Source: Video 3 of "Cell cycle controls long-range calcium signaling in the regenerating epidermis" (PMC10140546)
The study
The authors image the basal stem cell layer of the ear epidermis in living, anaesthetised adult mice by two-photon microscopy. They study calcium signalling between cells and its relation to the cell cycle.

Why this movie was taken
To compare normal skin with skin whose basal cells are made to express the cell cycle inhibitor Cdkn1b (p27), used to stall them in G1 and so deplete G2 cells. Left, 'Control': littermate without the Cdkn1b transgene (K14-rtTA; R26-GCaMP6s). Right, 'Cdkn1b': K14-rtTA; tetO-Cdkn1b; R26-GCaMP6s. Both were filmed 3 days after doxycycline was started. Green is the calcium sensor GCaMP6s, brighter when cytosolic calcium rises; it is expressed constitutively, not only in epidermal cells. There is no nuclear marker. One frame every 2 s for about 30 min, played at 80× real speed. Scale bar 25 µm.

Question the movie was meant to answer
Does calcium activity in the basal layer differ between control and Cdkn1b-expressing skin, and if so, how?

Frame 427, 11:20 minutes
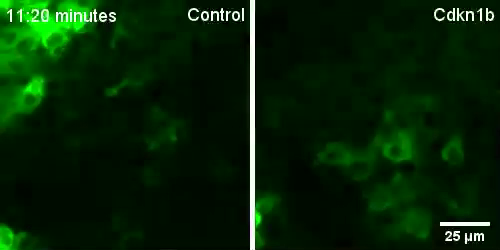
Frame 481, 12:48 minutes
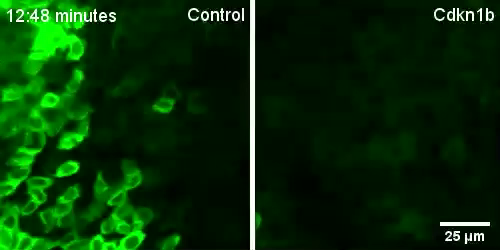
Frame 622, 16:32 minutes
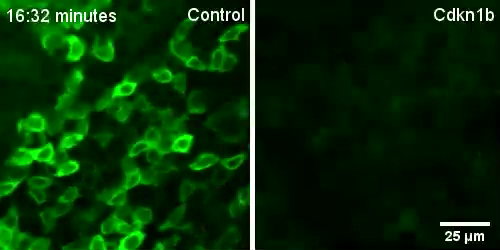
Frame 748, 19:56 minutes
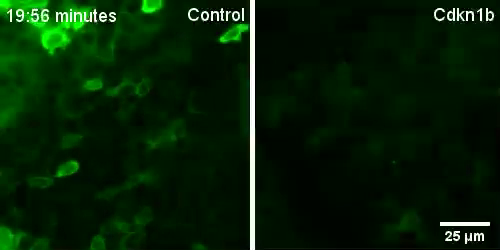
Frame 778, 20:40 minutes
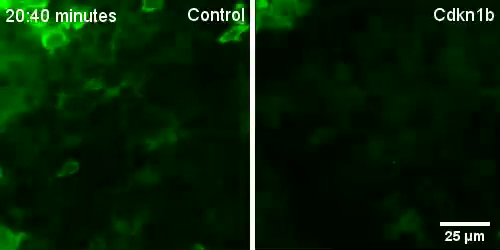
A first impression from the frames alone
Slow diffuse ramp before two abrupt multicellular events, lost after each. Seen: the diffuse glow with dark nuclei at this edge strengthens from about 09:22 through 10:14 and 11:04, and spread begins near 11:26. It is largely gone by 13:38-18:46. It is back by 19:36-21:32, a new group fires there at 22:00, and the area is dark again by 23:52. Two cycles of ramp, discharge and clearing look like slow loading toward a threshold (inference), for example IP3 or store-operated entry building over minutes. The weak point is that a similar glow at 00:00-04:40 led to no spread, so the ramp may be necessary but not sufficient. The glow could also be out-of-focus light from cells above or below. A predictive ramp would be more interesting than a random trigger.

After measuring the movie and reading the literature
Slow skin-cell glow weakly linked to calcium bursts
In one patch of living mouse skin a glow swelled three times over minutes and was raised before two bursts of calcium signalling, but none of 11 bursts examined elsewhere had such a build-up, and in one large field a slow rise about doubled a low chance of a burst.

The reader saw tissue at the left edge of the control field brighten before two calcium events and darken after each, and proposed slow loading to a threshold. Two tests the claim needs cannot be run here: z-stacks to place the glow in a layer, and raw movies from many fields. The test that could be run, looking for ramps before events elsewhere, came out against a general rule.

The glow is real. In one patch it swells three times, near 3.5, 10.4 and 20.2 min. Dark nuclei and border keep their positions, so drift is unlikely, and it follows the bright region only at 8-10.9 min. It rises over 90-115 s; two firing steps took 10 and 19 s. That it is calcium, and in which layer, is inferred.

Two of three swells preceded events. In both, the pixels that fired had risen and then held a plateau, for about 1 min before event 1 and 2 min before event 2. The bottom-left corner also rose, held and fired in the same few seconds as the first wedge cell. These facts favour the reader, as does the lower first swell at the event-1 pixels (40 against 51). Against: the first swell reached 70 at the event-2 pixels, as high as before event 2, and nothing fired; the wedge around the event-2 cluster was dimming; and tissue crossed by the first wave had been flat.

Elsewhere, 0 of 11 inspected events show a sustained ramp: one each in V5 and V3 controls, eight in V6, one in the Cdkn1b panel. V1 is mixed. Whole-footprint tests show nothing (0.51-0.54 of null), with injected rises of 10 detected. Tile tests show a small shift, 0.57-0.61 with intervals above 0.5. A slow rise is followed by an event in 15.9% of 8309 tile-windows against 8.0% for flat spells of the same tiles; falls also exceed flat spells (8.7% against 5.0%), so local activity explains part. This is one field with overlapping windows.

The source paper's passages and Figs. 1, 2, S1 and S5 show no precursor. Murata 2018, the nearest paper opened, reports follicle-centred spreading spikes without a slow precursor in the passages read.

Verdict: real slow swells in one patch; a loading mechanism is untested and a general ramp is not supported; weak facilitation stays open at about 15-20%.

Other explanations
1. Slow loading to a threshold in the same cells, about 12%. For: raised plateau at the firing pixels in 2 of 2 events and in the corner; at the event-1 pixels swell 1 stayed lower, 40 against 51. Against: about 1 min (event 1) or 2 min (event 2) of plateau before firing; swell 1 as high as the pre-event level at the event-2 pixels, 70 against 67-69, with no event; no ramp in 11 of 11 events elsewhere. The mechanism (IP3, store-operated entry) is untested.
2. Weak facilitation, about 20%. For: in V1, a slow rise >5 in a quiet tile is followed by an event within 3 min in 15.9% of 8309 tile-windows against 8.0% for flat spells of the same tiles; unmatched 16.1% against 7.9-10.7% under time shift. With 3x3 neighbours quiet, 8.0% of 2340 against 4.3% matched. Against: one field; tile-windows overlap and are not independent; falls also carry more events than flat spells (8.7% against 5.0%), so general local activity explains part; about 84% of rises are followed by nothing.
3. Out-of-focus light from slow activity in another layer: not separable here and overlaps the best explanation. For: diffuse look. Against: dark nuclei resolved at fixed positions.
4. Drift, bleaching or display scaling, under 5%: pattern and border fixed, three rises, far tissue at 11-14 in swells 1 and 2.

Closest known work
Nearest opened: PMC5919969 (Murata 2018, by passages), same ear skin with GCaMP3: single, clustered and radially spreading basal spikes, the last starting around hair follicles and recurring at about 140 s; granular cells raised for about 40 min. Same: multicellular events, follicle origin. Left as new: minute-scale diffuse swells in a fixed patch, and their weak link with later events.
PMC10140546 (source, by passages): same events, no precursor described, spinous layer called silent.
PMC8601605 (by passages), fly wing disc model: initiator cells above a threshold of PLC activity; same idea of threshold, other tissue, no minutes-long calcium ramp in the passages read.
Abstract or opening only, not opened: PMC5317010, PMC4980486, PMC3963930, PMC9581152.

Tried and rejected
Blur of the bright region, drift, a general ramp before large events. A first V1 script crashed. Discarded: V1 percentiles 0.83-0.91 in a check, where smoothing leaked the event into the pre-event window.
V1 results disagree by test and all are given: a check whole-footprint mean percentile 0.51 (160 events of 4-12 tiles), 0.54 (68), 0.52 (16 of 40 tiles or more); a check tile tests, unsmoothed, all tiles 0.568 (0.531-0.608, 123 events), initiators 0.574 (0.517-0.629, 95), events of 40 or more 0.599 (0.541-0.653, 19), high-base initiators 0.605 (0.530-0.676, 52), median rises only 0.3-0.9 grey level. The intervals exclude 0.5, against a reading of no precursor at all.
Post-event depletion: baseline fell more inside than in the ring in 11 of 16 V1 events and was lower after the event in V5 and V3, but not in V6; bleaching not separated. Of the eight V6 clusters, one had a brief flash 1 min before and one followed an earlier event; neither is a sustained ramp.

